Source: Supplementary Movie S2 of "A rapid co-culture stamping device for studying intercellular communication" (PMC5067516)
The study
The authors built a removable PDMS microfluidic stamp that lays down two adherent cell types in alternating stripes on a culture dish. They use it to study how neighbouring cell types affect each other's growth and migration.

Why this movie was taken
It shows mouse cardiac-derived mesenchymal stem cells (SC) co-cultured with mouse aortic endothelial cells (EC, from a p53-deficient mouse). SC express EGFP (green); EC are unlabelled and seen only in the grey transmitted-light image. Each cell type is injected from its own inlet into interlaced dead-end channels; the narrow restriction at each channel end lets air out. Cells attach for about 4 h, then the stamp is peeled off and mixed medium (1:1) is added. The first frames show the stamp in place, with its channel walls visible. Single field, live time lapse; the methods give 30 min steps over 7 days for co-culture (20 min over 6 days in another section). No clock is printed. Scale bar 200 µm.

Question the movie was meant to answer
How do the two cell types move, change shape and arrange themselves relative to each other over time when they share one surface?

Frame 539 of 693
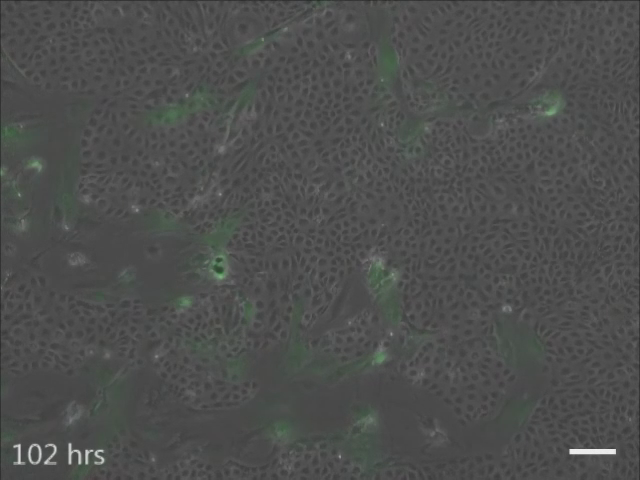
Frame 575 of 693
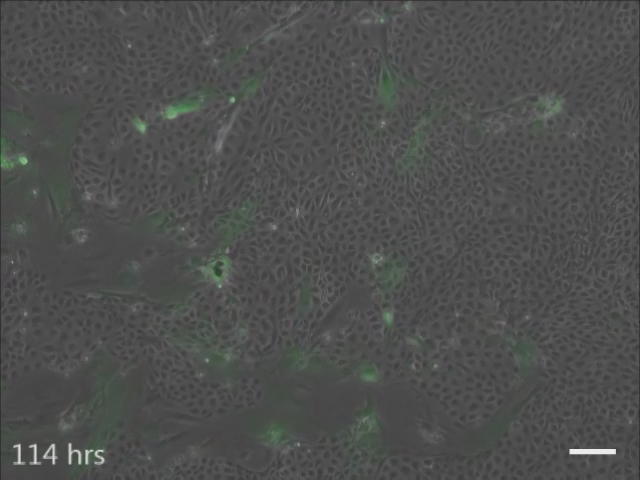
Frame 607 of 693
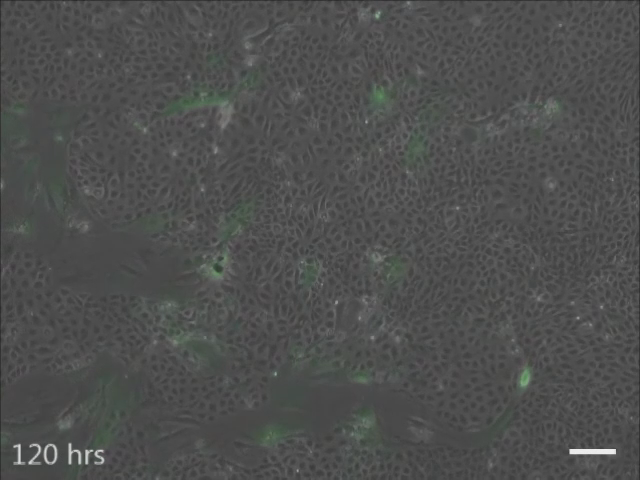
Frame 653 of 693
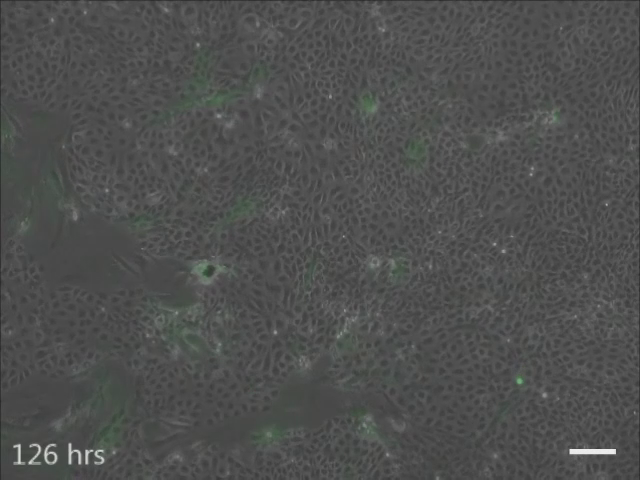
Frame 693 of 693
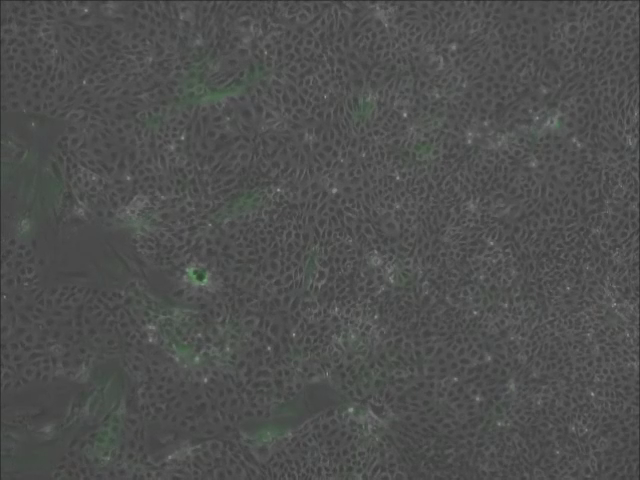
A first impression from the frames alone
EGFP overlaps cobblestone EC outlines, suggesting SC survive under or over the EC sheet. Seen: in the pocket and in the oblique band (clear at frames 574 to 653), diffuse or net-like EGFP occupies the same area as closely packed EC-like outlines, and does not fill an EC-free gap. Overlap in transmitted light and EGFP does not give depth. Inference: the EC sheet may be riding over thin SC, or SC over EC, so part of the apparent SC loss could be burial. EGFP uptake or cell fusion is a less likely alternative. This would change the movie's main reading, from SC elimination to two-layer assembly resembling an endothelium over mural cells.

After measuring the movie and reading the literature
Some stem cells overlap the closing endothelial sheet
In one filmed field, at least one band of green heart stem cells stays visible, and moves about a tenth of a millimetre, in a place where an unbroken cobblestone of endothelial cells is also seen, so the two kinds of cell overlap there, although about half of the followed stem cell patches simply lost their green signal.

What cannot be tested comes first: this movie has no depth, no cell markers and no second green field. So which cell is on top, how long covered stem cells live, and any likeness to a vessel wall stay open.

The overlap itself is there. The oblique green band above the dark-cored clump begins as smooth stem cell ground. Later its outline is filled with endothelial-density nuclei: only 3% of it lies more than 8 px from one, against 48% before and 2% in pure endothelium. The same measure reads true stem cell ground as empty. The pocket below the clump is weaker, with gaps and a visible stem cell body.

In this one band the overlap looks active. Its tip moves about 100-110 um and the rear follows, at fixed thresholds and at one set by the band's own brightness. The grey texture goes the other way. The new ground had 9.6 nuclei per 1000 px before green arrived and 11.5 after, though dips to 7.6 and 5.7 on the way mean a brief opening is not excluded.

How general is it? Less than a first list of patches suggested. Of 50 newly green patches, 7 lay in endothelium that stayed closed; 22 began on open ground. A gain-free version gives 6 of 40. Overall display green rose at that time, so some patches may be dim cells becoming visible. Of 6 green bodies on open ground at frame 499, 2 were later mostly covered, 1 partly, and 3 had lost most of their green. Loss or departure is therefore at least as common as cover. The field-wide rise of green in endothelium-dense ground, 8% to 73%, mostly follows the dish filling up. Only 3 tracked nuclei entered and 1 left a green outline.

So the first reader's observation holds, and the burial idea holds for part of the cells. It does not replace loss as the movie's main reading, and a two-layer assembly like a vessel wall is not shown.

The paper has this in words. Figure 4B, the same field, is captioned as overgrowth of stem cell clusters, and the text says endothelium 'overgrow' and is 'undermining' them. It plots no overlap; supplementary figures S1 and S2 show only migration. It counts stem cells by their dark elongated look, so covered cells could be missed, which is untested. Mesenchymal cells crossing aortic endothelium and quiet muscle cells beneath endothelium are known. What is left is one measured case of overlap from a sideways meeting.

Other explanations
1) Chroma smearing or lag (8%): explains blocky edges and small patches. Against for the band: gap share 0.03 vs EC 0.02 and chroma follows moving patches. 2) Display gain revealing dim SC already there (15% for the small patches, under 5% for the band): field green rose in 519-569, but the gain-free count is still 6 of 40 and the band tip still advances. This would still be overlap, not entry. 3) Crowded SC that look like EC (5%): against, density matches the EC field and mosaic is continuous. 4) EC uptake of EGFP debris or fusion (5% for band, 20% for pocket): against in the band, unit motion opposite to texture; bright spots in the pocket leave it open there. 5) Thin SC strands between EC in one layer (10% band, 25% pocket): pocket keeps gaps of 0.07-0.08. 6) SC above rather than below EC (40-45% given overlap): no test possible; paper says both 'overgrow' and 'undermining'. 7) SC elimination as the main fate: not a rival to overlap in the band, but supported as often by the body counts, 3 of 6.

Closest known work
Nearest: the source PMC5067516 (opened), which says EC overgrow and undermine SC. New here: a pixel measure of overlap, one band moving in a closed EC footprint, and fate counts. PMC3182247 (opened in passages): murine MSC crawl and spread on, and transmigrate across, murine aortic EC, and it cites MSC integrating into EC layers; similar cell types, but MSC are added on top of stimulated EC, not met sideways. PMC9534971 (opened in passages): EC seeded on SMC, with SMC proliferation low beneath EC islands; two layers imposed by seeding. PMC4266671 and PMC4183660: abstract openings only, tumour cells entering EC monolayers.

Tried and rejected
Contrast-texture EC classifier: rejected, it marked debris and missed calm EC. Nucleus linking across the EGFP edge: 215 of 1312 tracks reached 20 steps; 3 in, 1 out, too few. First patch list used overlapping windows and cut each list at 9, so it overstated repeats; replaced by the full count in a check, which narrowed the claim from 'many' to 7 of 50. Fixed-threshold gain worry: rechecked with rank and band-own thresholds. Frame repeats: none in kept frames. Needed but impossible here: depth sections, EC and SC markers, survival, repeat in a second EGFP movie. Searches found no lateral stripe case with measured layering; not proof of absence.

